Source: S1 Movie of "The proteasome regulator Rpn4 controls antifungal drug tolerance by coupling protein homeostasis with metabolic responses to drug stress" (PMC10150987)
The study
The authors compare C. albicans with and without the RPN4 gene, testing stress and drug responses, cell shape and interaction with immune cells.

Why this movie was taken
It is part of the basic description of the mutant. Mouse bone marrow-derived macrophages were infected with wild type, one of two independent RPN4 deletion clones (rpn4Δ/Δ x and y), or the matching strains with RPN4 put back. Fungal cells not taken up after 1 h were washed away. Brightfield live imaging at 37°C and 5% CO2 (20x objective according to the methods) covers 2–9 h post-infection; no fluorescent marker is shown. Scale bar 100 µm. The file opens with a title card; the strains are probably shown as successive clips, but the layout, the order and the interval between frames are not stated. Many frames are repeats. Brightness and contrast were adjusted.

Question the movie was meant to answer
What shape and growth do the fungal cells show after uptake by macrophages, and does this depend on RPN4?

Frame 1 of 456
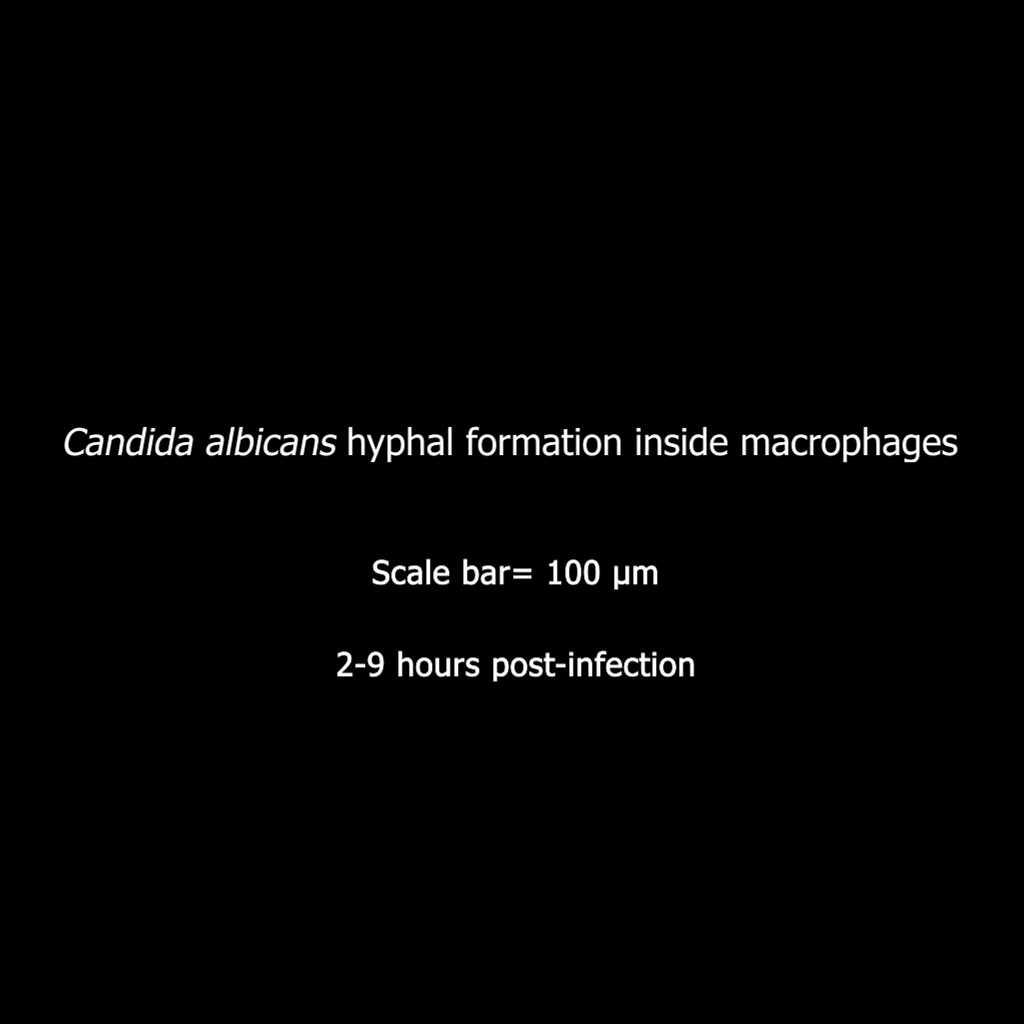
Two living partners are about to meet: mouse bone marrow-derived macrophages and the *Candida albicans* cells they have swallowed. From other work, macrophages recognise fungal wall sugars such as β-glucan, enclose the yeast in a phagosome, and attack it with acid, oxidants and nutrient limitation. *C. albicans* can respond by switching from budding yeast to hyphae, tubes that extend at the tip by polarised secretion and wall building. Warmth, CO2, amino acid use and rising phagosomal pH all favour this switch. A growing hypha can stretch and pierce its host, while candidalysin and inflammasome-driven pyroptosis also help kill it.

Rpn4 is best known in yeasts as the activator of proteasome genes, raising capacity to degrade damaged proteins. Cells lacking it might therefore cope poorly with phagosomal stress, or remodel their proteins too slowly for filamentation; whether they do is what the comparison of wild type, deletion clones and restored strains tests.

No cells are visible yet: the title card gives only the subject, hyphal formation inside macrophages, and the 2–9 h window. Because uptake and washing come before that window, filamentation may already have begun when the first cells appear, so the movie cannot show its earliest steps.

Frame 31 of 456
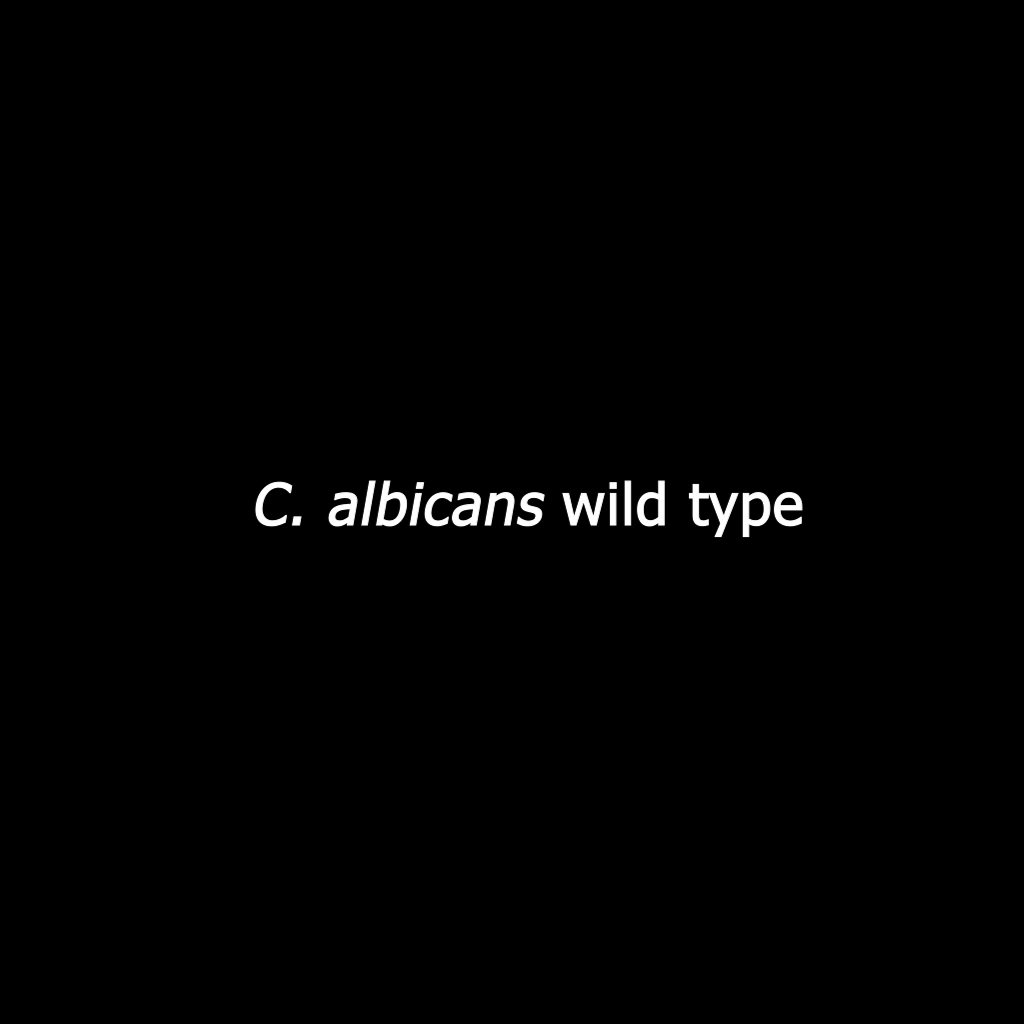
The wild-type fungus, with both copies of RPN4 intact, comes first and sets the baseline for the comparison; no cells are visible yet, only the strain name, so nothing about growth or shape can be read. A card carrying a single strain supports the expectation that the strains follow one another as separate clips.

What the wild type will establish is how quickly an engulfed cell with normal Rpn4 control elongates, whether its hyphae outgrow the macrophage, and how long the host cells stay intact. In other studies, wild-type *C. albicans* usually forms hyphae within macrophages over the first few hours, so filaments may well be present when this clip opens. Because each strain would then sit in its own field, differences in how many yeast each macrophage took up could also affect the later comparison, separately from RPN4.

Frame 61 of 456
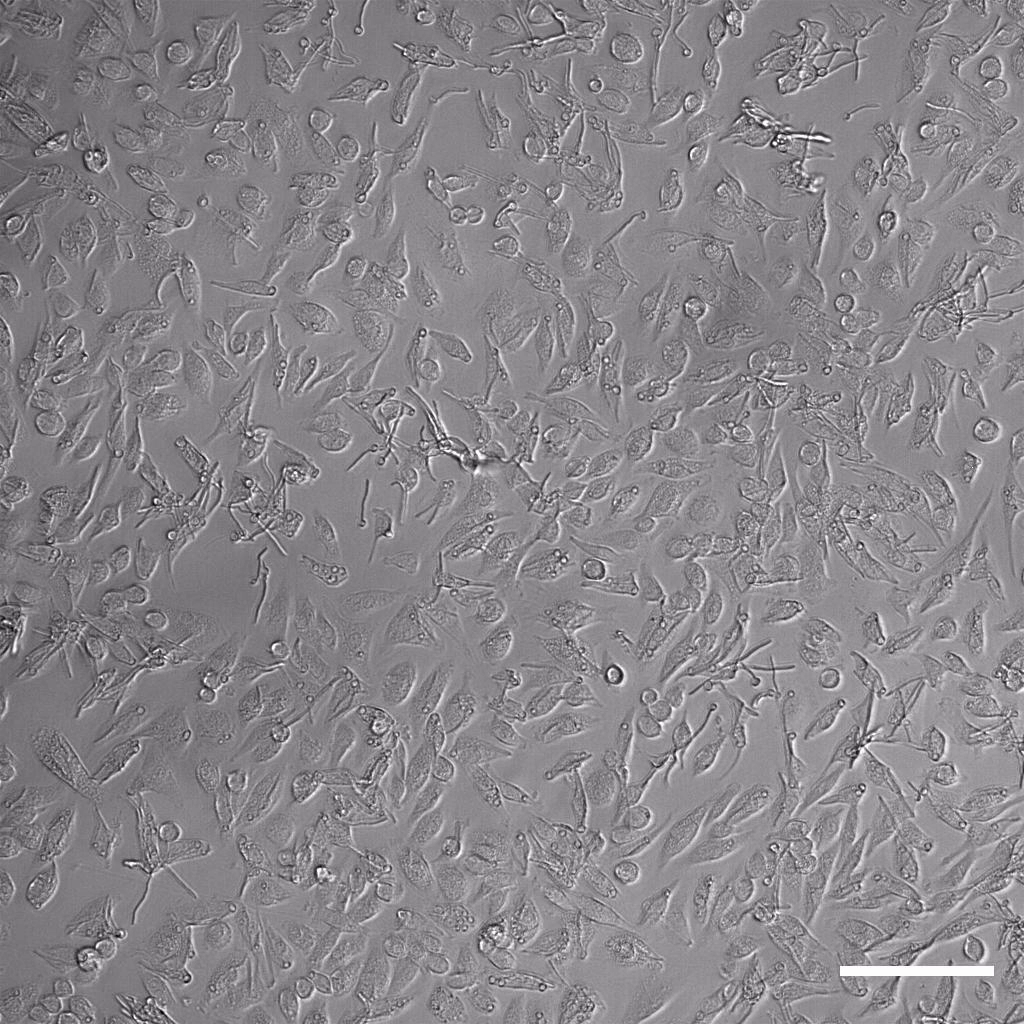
Wild-type *C. albicans* has already switched to hyphal growth. Many cells carry a thin, straight, unbranched tube with a small round body at one end, probably the mother yeast. The longer tubes reach about 30–50 µm against the scale bar, longer than many of the macrophages. In other work hyphae extend roughly 15–20 µm per hour at 37°C, so these probably started within an hour or two of uptake, which fits an early point in the window, although this frame shows no clock.

Several hyphae often radiate from one cluster, suggesting macrophages that took up several yeast. Some macrophages look stretched along a filament, and other tubes project well beyond any cell body. Brightfield cannot establish whether those have pierced the host, are still wrapped in membrane, or were never engulfed. Most macrophages remain spread and granular, so the host layer is largely intact; the few rounded ones may be stressed or just loosely attached.

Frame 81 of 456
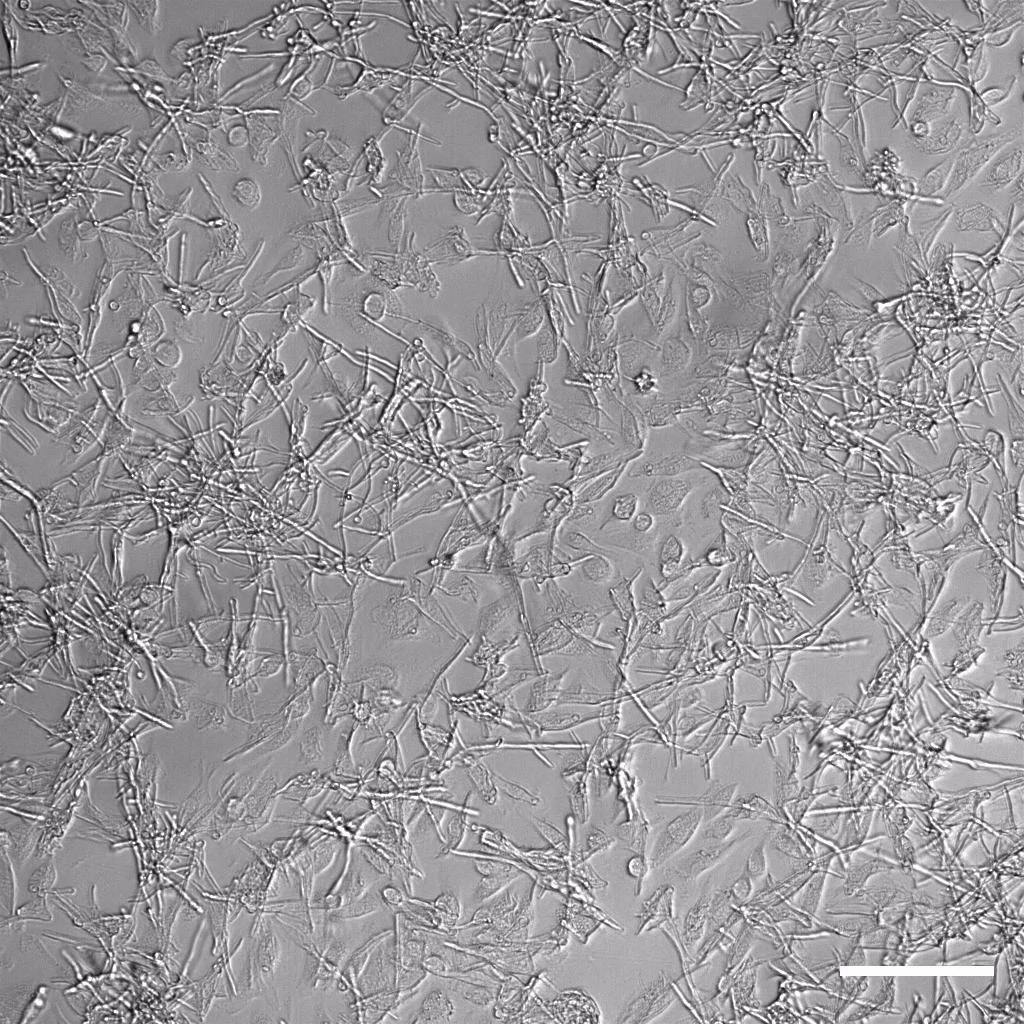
Wild-type *C. albicans* has outgrown its hosts: hyphae lengthened steadily from the clusters already present, and neighbouring clusters have merged into a crisscrossing mesh. Some filaments now approach 100 µm, about twice the earlier maximum and far longer than a macrophage. Growth on this scale suggests that phagosomal attack did not stop tip extension. More active tips, from branching or later germination, could add to the mesh, but the overlap hides most branch points.

The macrophage layer deteriorates as the mesh thickens, most clearly in the second half of the interval. Fewer plump, separate cells remain; some have become crumpled and coarsely granular, others thin and flat, and cell-free areas have opened. Piercing, candidalysin and pyroptosis could all contribute, as could glucose depletion by the fungus, shown in other work to kill macrophages. Without a viability dye, death is probable but unproven, and some gaps may come from macrophages migrating toward, or being dragged by, hyphae. Some intact cells persist between clusters, so host loss is incomplete.

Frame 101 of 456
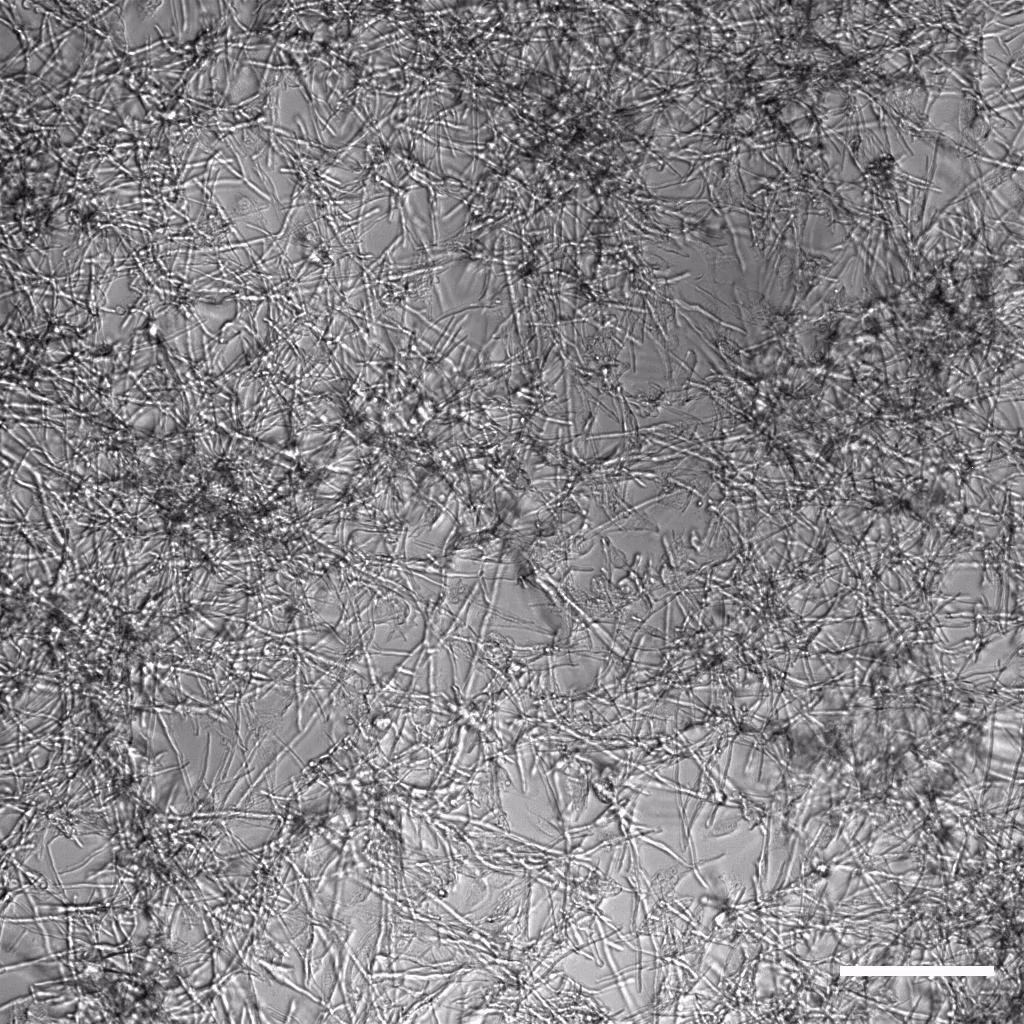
Wild-type *C. albicans* now dominates the culture, its mesh having thickened into an almost continuous hyphal mat with no visible slowdown. Filaments thicken the old clusters first, then invade the remaining open spaces, where many short tubes now appear among the long ones. These fit new branches, although some could be the ends of hyphae arriving from elsewhere. More active tips would let biomass rise faster than any single hypha elongates. The densest clusters look dark and blurred, probably because hyphae pile up in depth.

Macrophages lose ground throughout: scattered granular cells still occupy the gaps midway, but by the end mostly faint, flattened remnants are left. Overgrowth hides some cells, but their loss from clear gaps too strengthens the case for host death, without identifying its cause. Most growth is now probably outside phagosomes, so later strain differences at this stage would reflect general hyphal growth as well as escape from macrophages.

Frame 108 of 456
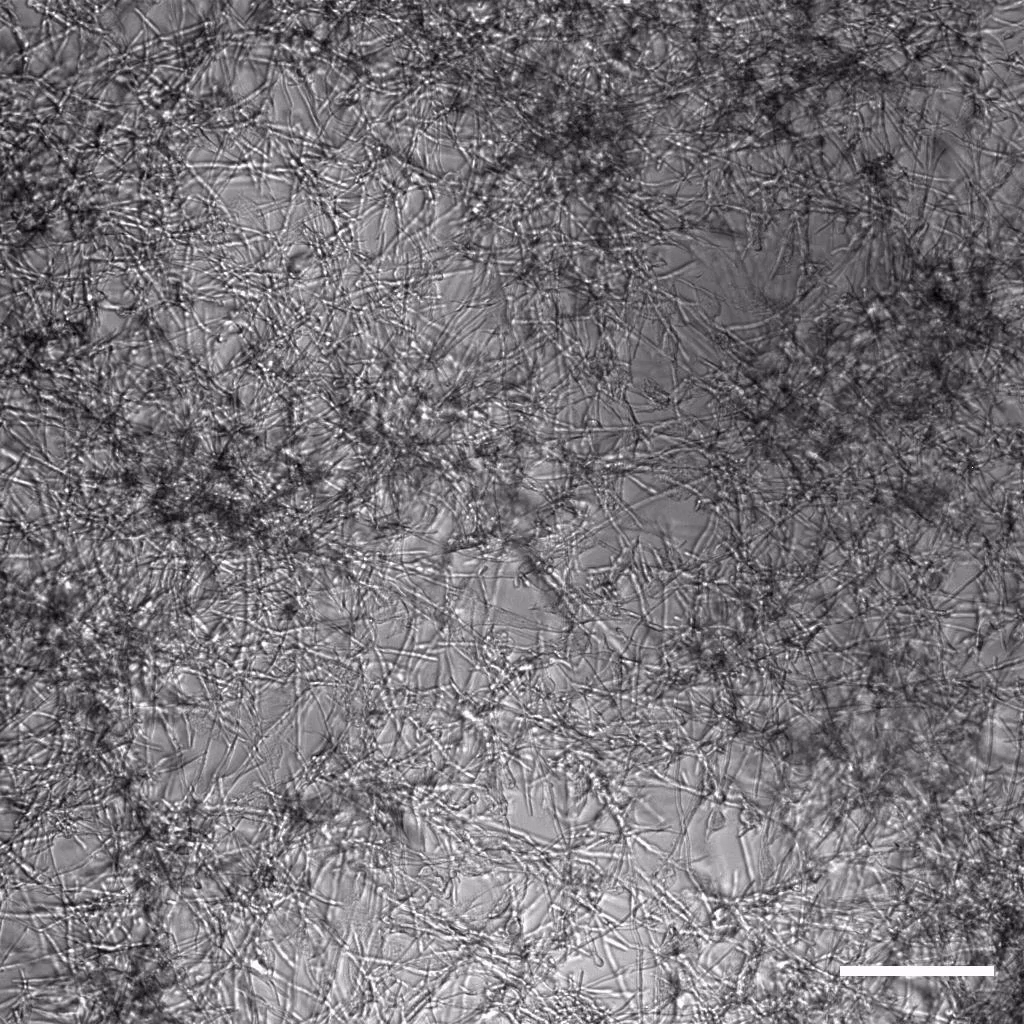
Wild-type *C. albicans* keeps extending and is increasingly building upward as well as sideways, because the open substrate is nearly used up. Hyphae push further into the remaining gaps from their edges, and places that held short, separate tubes now carry longer, crossing filaments. This shows that many of those tubes had actively growing tips, whether they began as branches or arrived from neighbouring clusters. The oldest clusters darken and blur steadily while hyphae in nearby gaps stay fairly sharp, so stacking above the focal plane explains this better than a general focus shift.

Only thin, granular macrophage remnants remain visible in the gaps, with no sign of host recovery or of hyphae being cleared. Nutrients must be falling under so much biomass, yet growth has not visibly stopped. With the field almost covered, area alone now underestimates fungal growth, so the earlier stages offer the fairer comparison with cells lacking RPN4.

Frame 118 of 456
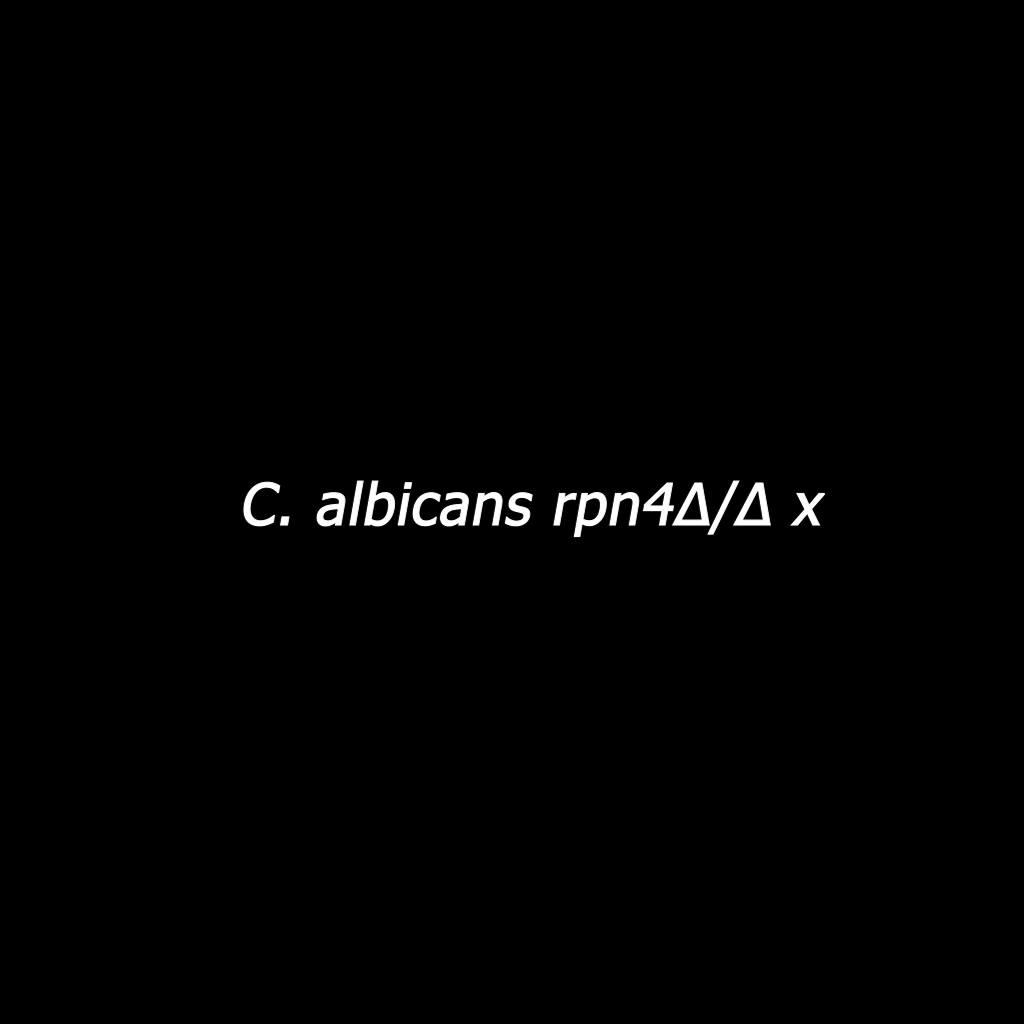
The first fungus lacking both copies of RPN4, clone x, comes next; its title card shows no cells yet, so its shape and growth cannot be read. The wild-type clip ended with a dense hyphal mat and little recognisable host layer, and this second card confirms that the strains follow one another.

In baker's yeast, Rpn4 is itself rapidly destroyed by the proteasome, so it builds up when proteolysis falls short and raises proteasome production. Cells without it keep basal proteasome activity but compensate poorly under stress. If that holds here, the mutant might grow fairly normally until phagosomal damage overloads it. Three outcomes need separating: failure to start hyphae, slower extension of normal hyphae, or a different form such as yeast or pseudohyphae. Because *C. albicans* can acquire chromosome changes during strain construction, any defect in x should recur in y and be reversed by restoring RPN4.

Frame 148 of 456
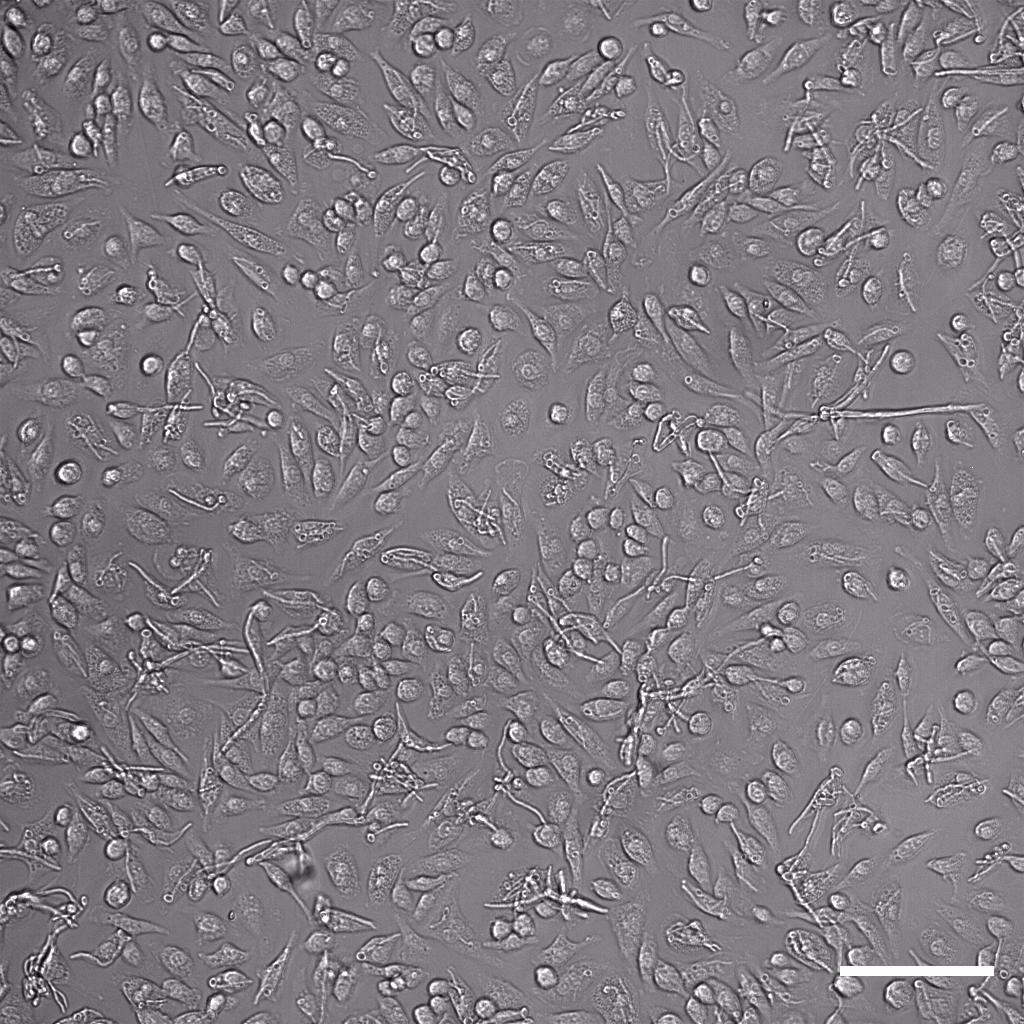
Clone x can form filaments inside macrophages without RPN4, which rules out a complete failure to start hyphae. Many small round mother cells already carry narrow tubes, commonly about 20-40 µm long, with a few longer. This overlaps the range in the wild type's first view, so any early delay is not obvious by eye, though matching clip times is an assumption. The tubes look mostly parallel-sided, favouring hyphae over pseudohyphae, but septa and slight constrictions are not resolved. Basal proteasome activity is probably enough to support this switch.

Several tubes lie bent or folded within macrophage outlines, as expected when a growing tip meets the host's edge, while others stretch cells or extend beyond them. The longest straight projection, nearly 100 µm, may include drawn-out host cytoplasm or hyphae lying end to end. Most macrophages remain plump or spread, and many show no obvious fungus, so host loss is limited so far. The open question is now whether extension and overgrowth keep pace with wild type.

